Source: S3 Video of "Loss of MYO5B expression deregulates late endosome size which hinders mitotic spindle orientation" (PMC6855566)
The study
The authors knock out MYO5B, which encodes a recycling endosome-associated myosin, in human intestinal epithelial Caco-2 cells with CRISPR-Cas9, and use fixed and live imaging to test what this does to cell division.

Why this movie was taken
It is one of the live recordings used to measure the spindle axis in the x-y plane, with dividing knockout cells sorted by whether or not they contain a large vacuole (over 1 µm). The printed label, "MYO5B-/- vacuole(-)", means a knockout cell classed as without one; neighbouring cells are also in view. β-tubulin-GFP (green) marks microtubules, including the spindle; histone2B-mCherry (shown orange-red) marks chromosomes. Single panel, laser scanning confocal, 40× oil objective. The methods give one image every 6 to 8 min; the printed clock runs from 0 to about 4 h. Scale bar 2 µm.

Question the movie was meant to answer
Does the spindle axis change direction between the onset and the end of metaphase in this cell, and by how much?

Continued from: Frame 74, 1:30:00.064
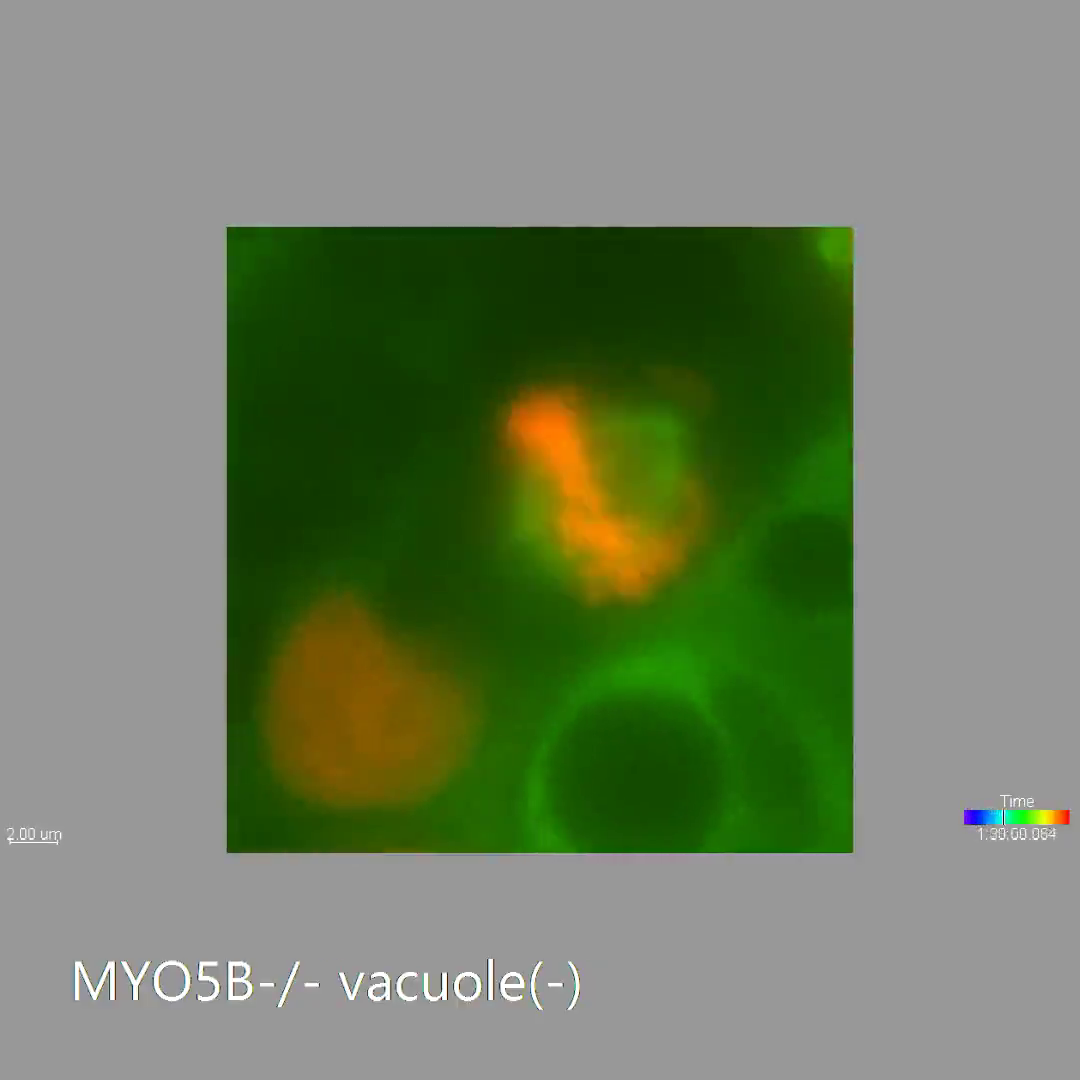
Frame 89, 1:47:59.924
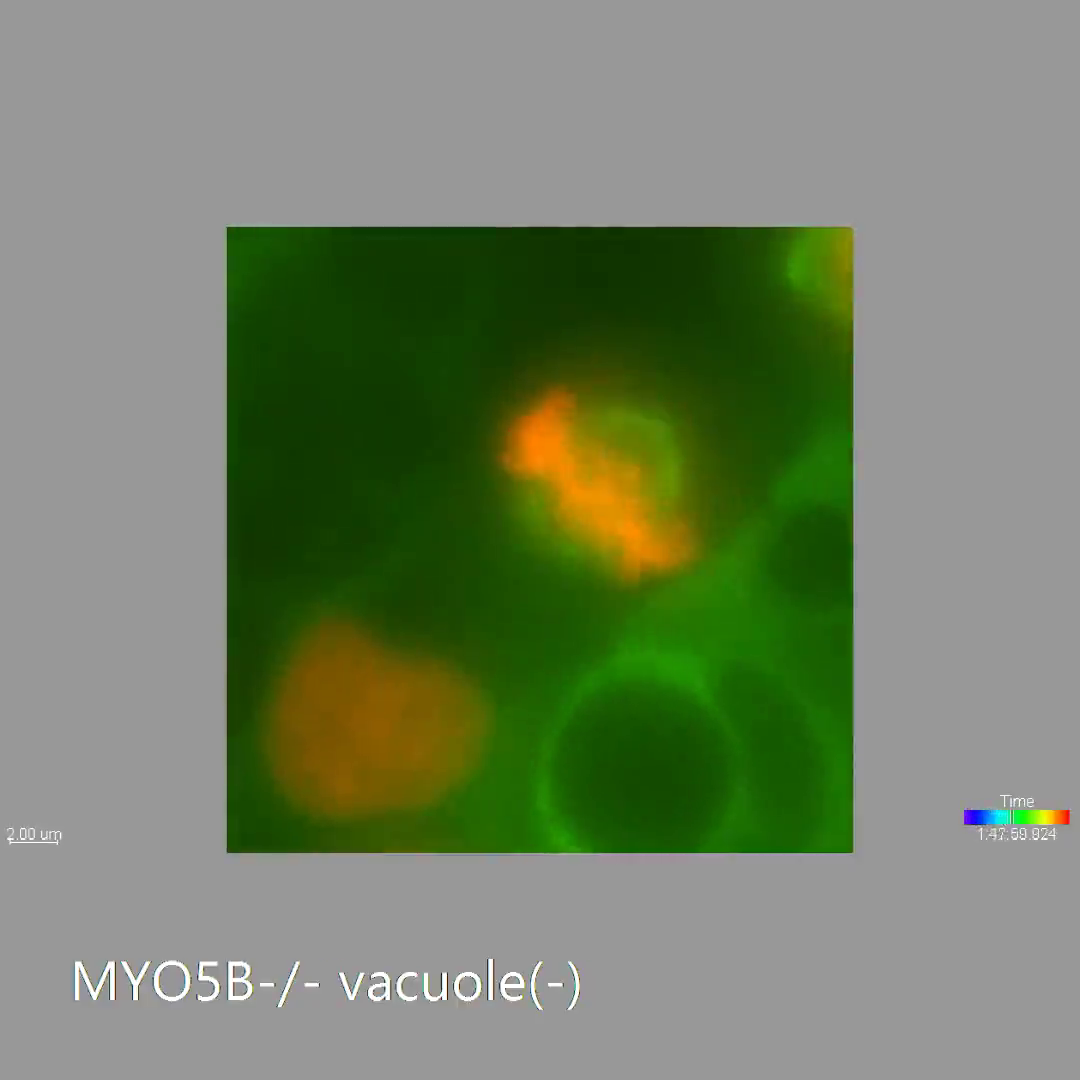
The central cell has largely finished congression and is now in metaphase, with no chromatid separation visible by 1:48. By about 1:36 the curved end of the histone2B band had straightened, and the stray clump had faded; it is no longer distinct by 1:42, so it probably joined the plate or left the plane. The plate remains ragged, as expected while kinetochore microtubules are still adjusting, and the spindle checkpoint may still be holding anaphase.

The plate has turned by about 15° since 1:30, mostly in the first six minutes, with only about 5° afterward, near the measuring error. Because much of the early turn came with straightening, about 1:36 is a better baseline than my 1:30 choice. So far the axis is nearly steady, as cortical dynein could maintain, though the movie cannot show dynein.

Tubulin forms a broad arc on one side and a weaker zone on the other, without sharp poles. The spindle is probably tilted, so turning out of plane could be missed.

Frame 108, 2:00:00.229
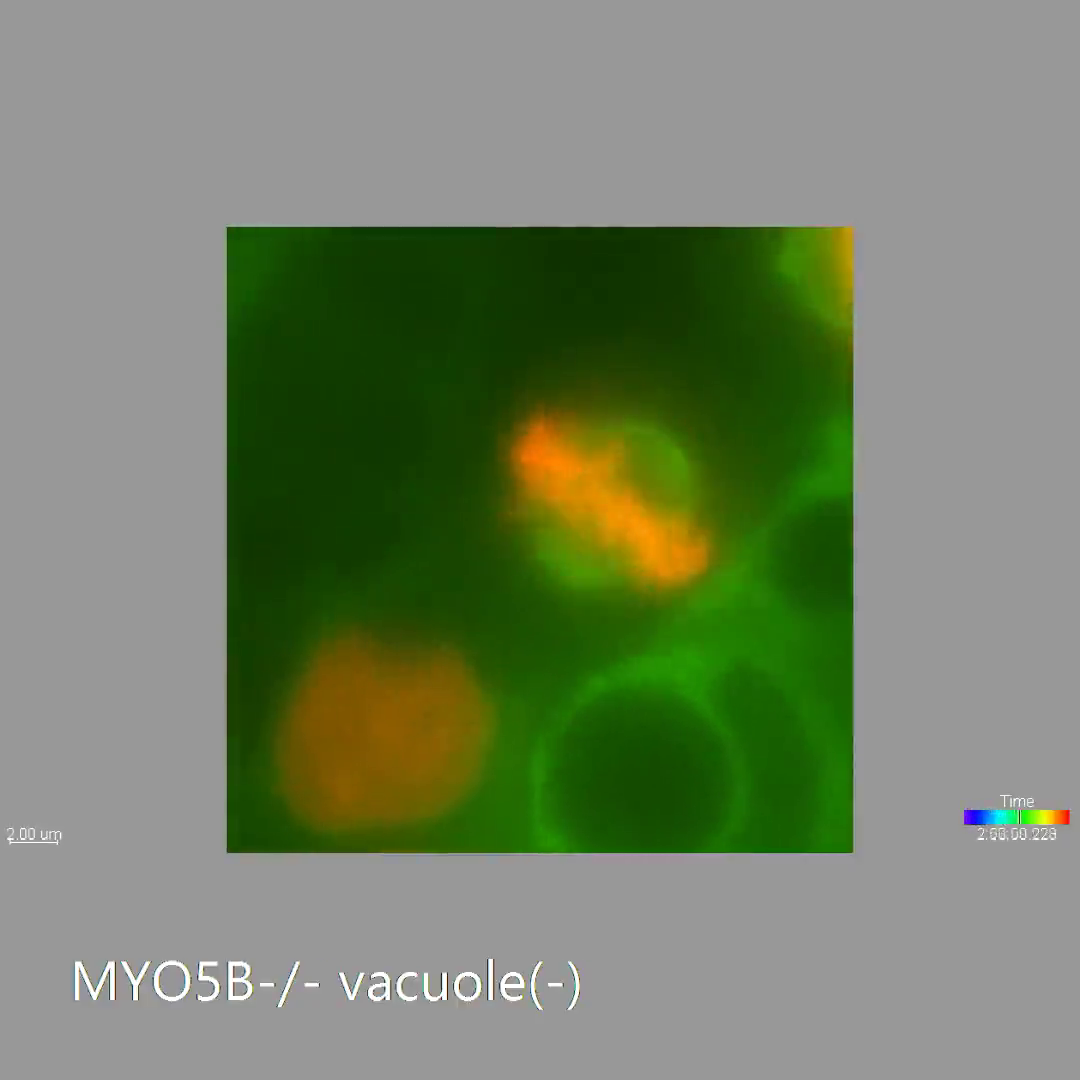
The central cell remains in metaphase at about 2:06, still with one chromosome plate and no chromatid separation, but its spindle has turned modestly. The plate swung about 9° in plane between 1:54 and 2:00, after hardly moving from 1:48 to 1:54, and then held to 2:06, so my "nearly steady" reading was premature. Uneven dynein pulling on astral microtubules could cause such a turn, but chromosome rearrangement within a ragged plate, or tilt, could account for part of it.

The spindle is now easier to read: β-tubulin forms clearer, more balanced zones on both sides of the plate, and the line joining them is roughly perpendicular to it. The weaker half has probably come further into the imaging plane, as if the spindle levelled, although microtubule growth there could look similar.

A small histone2B bulge projects toward one half-spindle by 2:06. It may be a chromosome still oscillating or incompletely aligned; one such kinetochore could keep the checkpoint active. Anaphase onset is still needed to fix the end-point axis.

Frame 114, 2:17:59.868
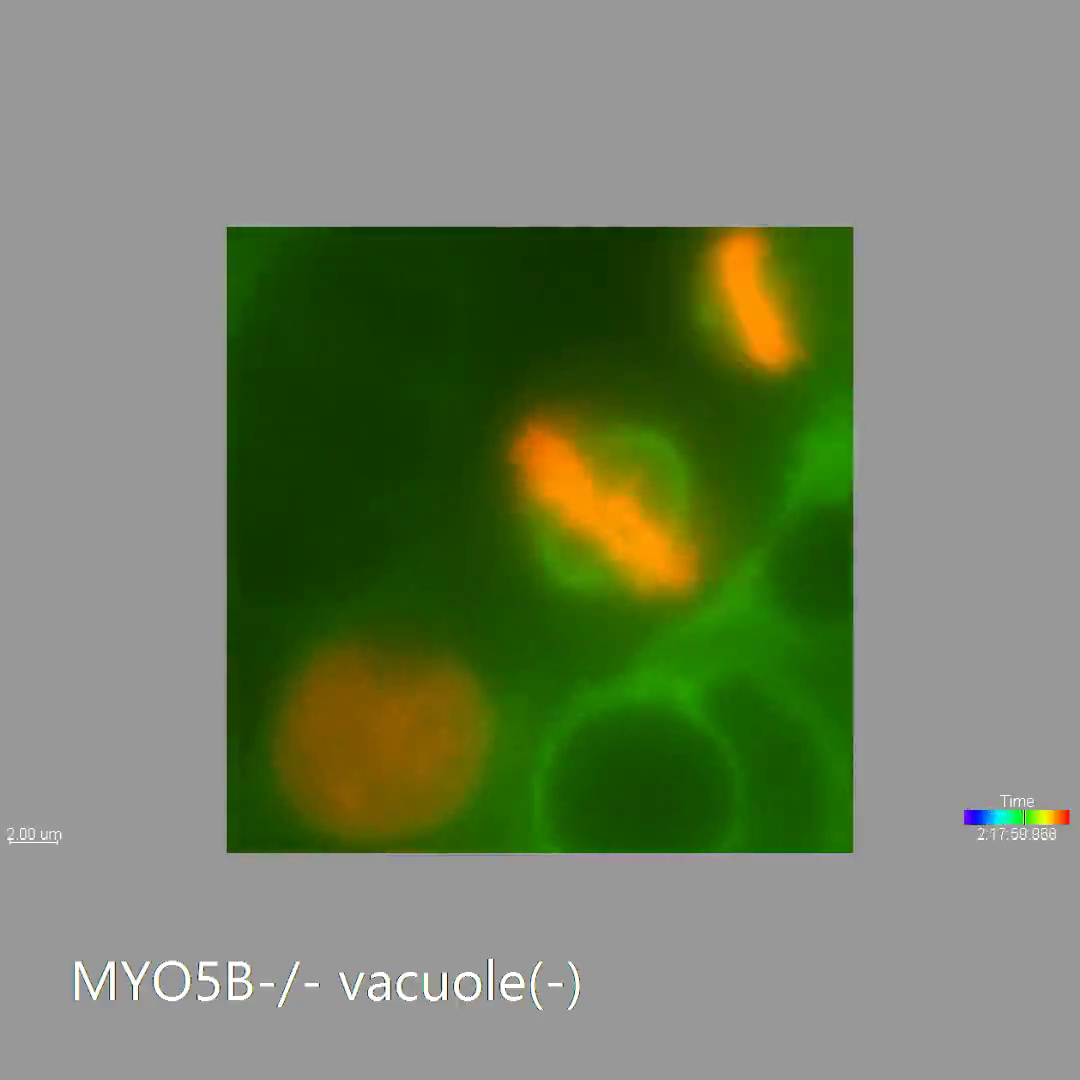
The central cell is still in metaphase, about 42 min after the 1:36 baseline, while the mitotic neighbour at the edge of the field has probably entered anaphase. In that neighbour, the chromatin moved about 3 to 4 µm toward the central cell between 2:12 and 2:18 and now forms a smooth, slightly curved band with tubulin on its leading side. Separase cleavage of cohesin, followed by kinetochore-microtubule shortening and spindle elongation, would give such a set. Its sister set is out of view, so displacement of the whole spindle remains possible.

In the central cell, the plate turned a further 4° or so by 2:12 and then swung back about 7° by 2:18, as it became straighter and more compact. The two steps oppose each other and each is only a little larger than the measuring error, so the spindle may be rocking about a nearly fixed axis, as uneven astral pulling could cause, or chromosomes may be shifting within the plate. The half-spindles stay on either side. A small histone2B projection toward one half-spindle remains, so a late-aligning chromosome could still be keeping the checkpoint active. Without chromatid separation, the end-point axis is not fixed.

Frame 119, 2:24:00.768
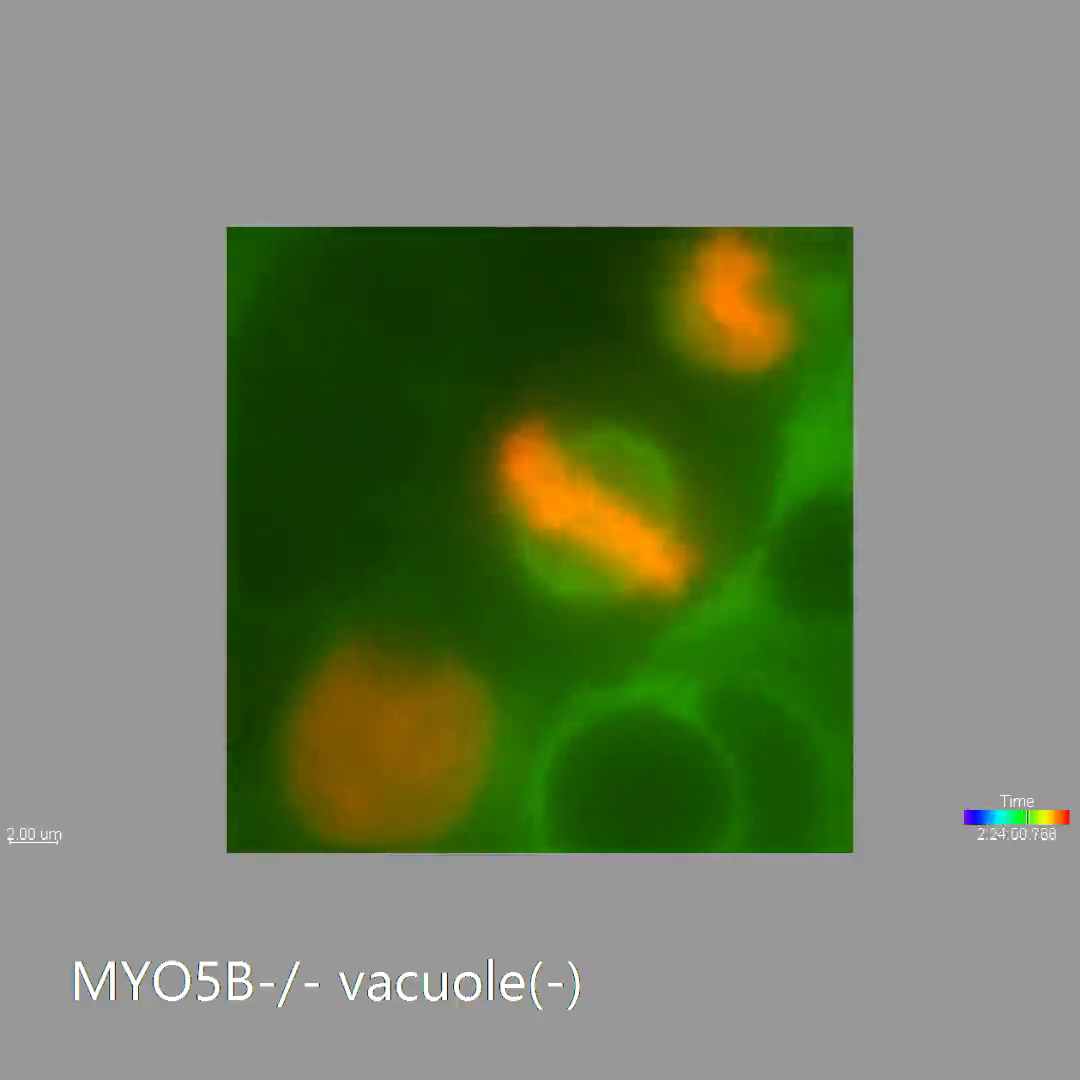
The central cell is still in metaphase, about 48 min after the 1:36 baseline, with its chromosomes in one plate and no chromatid separation. The small histone2B projection into one half-spindle is no longer visible, so that chromosome may have aligned, although it could have left the plane. If it was the last one unattached, the checkpoint could now be satisfied, but anaphase has not begun. The plate turned by about 6°, undoing the swing of the previous six minutes, so the spindle still seems to rock around one axis rather than rotate steadily. Both half-spindles shifted with it by roughly half a micrometre, as one mechanical unit.

In the neighbour, the chromatin changed from a smooth band into a shorter, dimmer, bent mass, hollow on the side away from the central cell, and lies slightly closer to that cell. This fits a daughter chromosome set late in anaphase or entering telophase, as bending and compaction are common then. Tilt out of plane could also dim and shorten it, and its sister set remains unseen.

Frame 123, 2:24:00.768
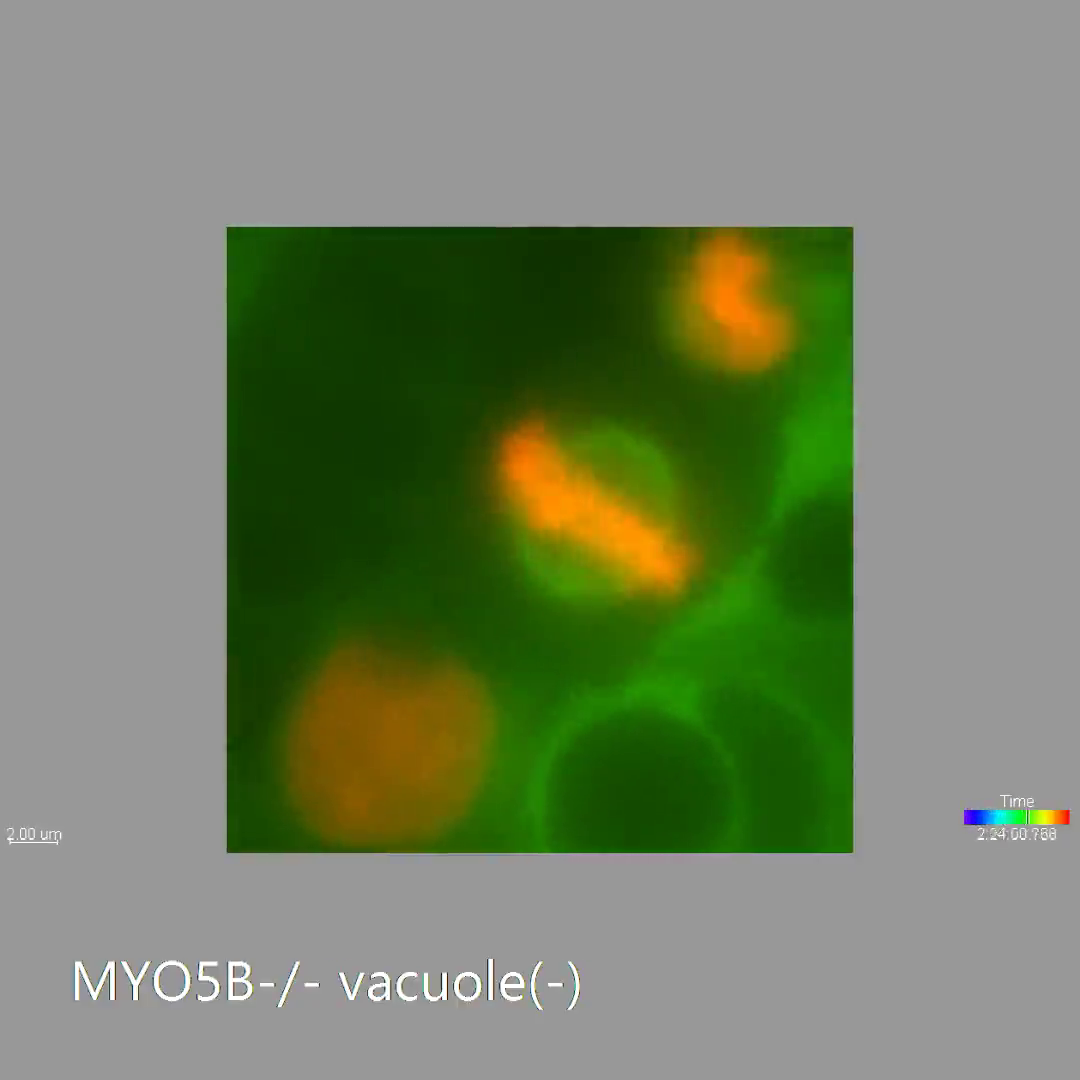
The central cell is still at the same recorded moment of metaphase: the clock has not advanced, and its single chromosome plate and the half-spindle on either side are unchanged. This match comes from a repeated time point, so it adds no metaphase time and is not evidence that the axis is being held or that the checkpoint is delaying anaphase. The neighbour's bent chromatin mass, probably a late-anaphase or telophase chromosome set, is likewise unchanged, which says nothing about how fast it is exiting mitosis.

The axis measurement therefore stands where it was, about 48 min after the 1:36 baseline, with no chromatid separation to fix its end point. The next recorded time point matters because the plate now looks fully aligned in this plane. If the last kinetochores have attached, the sister chromatids should soon separate along the spindle axis; if not, the plate should persist and could still turn.

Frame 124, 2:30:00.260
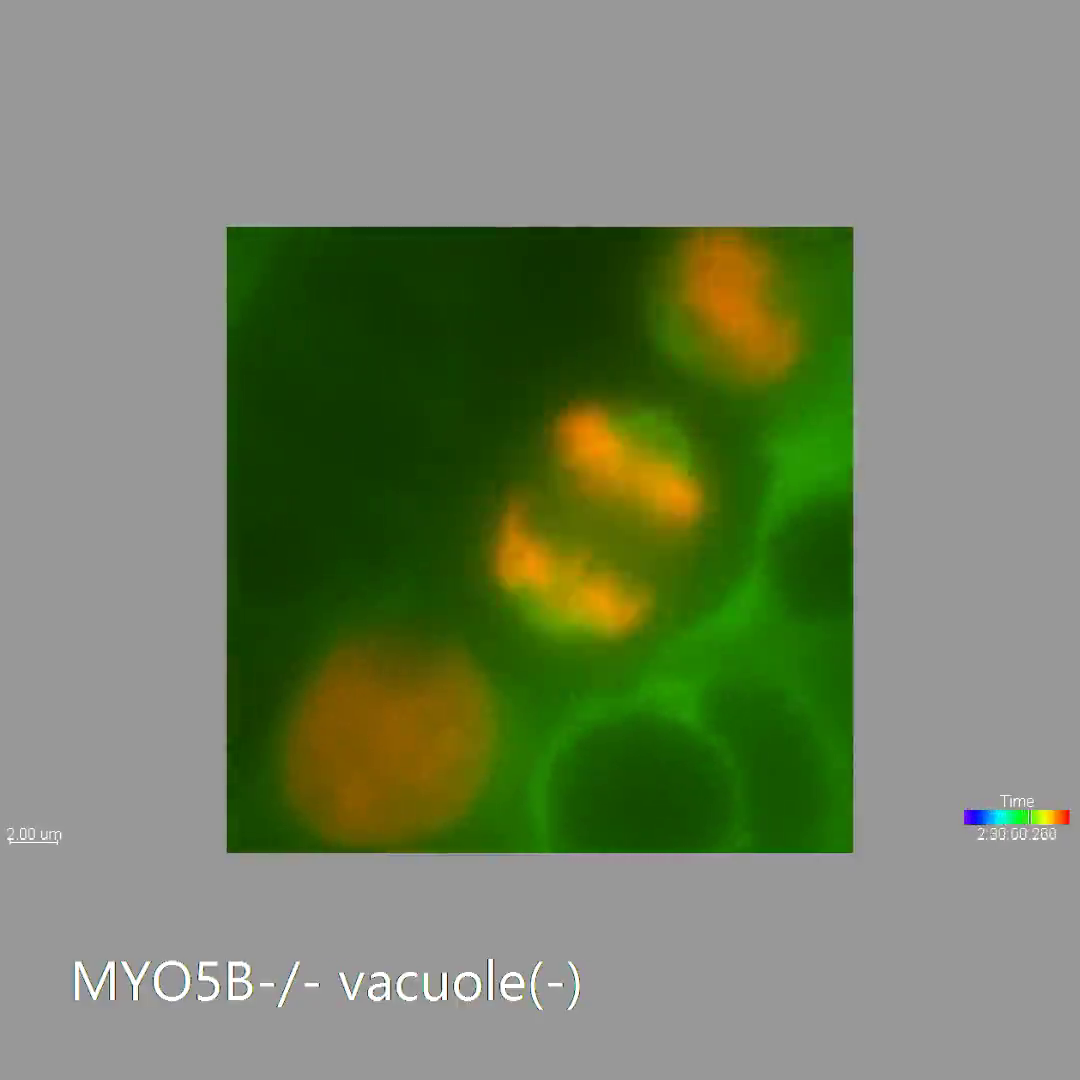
The central cell has entered anaphase: its sister chromatids have split into two sets about 5 µm apart, each roughly 7 µm long, where one plate stood six minutes earlier. This means the checkpoint has been satisfied and separase has probably cleaved cohesin. Each set keeps β-tubulin on its poleward side, and dimmer tubulin fills the gap, as expected of a bipolar spindle with a midzone. Shortening kinetochore fibres and spindle elongation could both contribute. One end of a set trails toward the midzone, probably a lagging chromosome arm, and no furrow is evident.

Onset between 2:24 and 2:30 puts metaphase at about 48 to 54 min from 1:36. Both sets lie nearly parallel to the former plate, and the line joining them is within about 10° of its perpendicular, so the axis was largely kept. From 1:36 to 2:24 the plate made a net turn of about 14° in plane, because one clear swing was followed by small turns that partly cancelled. Taken to the line joining the sets now, the change is about 20°.

The neighbour's chromatin is dimmer and less hollow, through either mitotic exit or tilt.

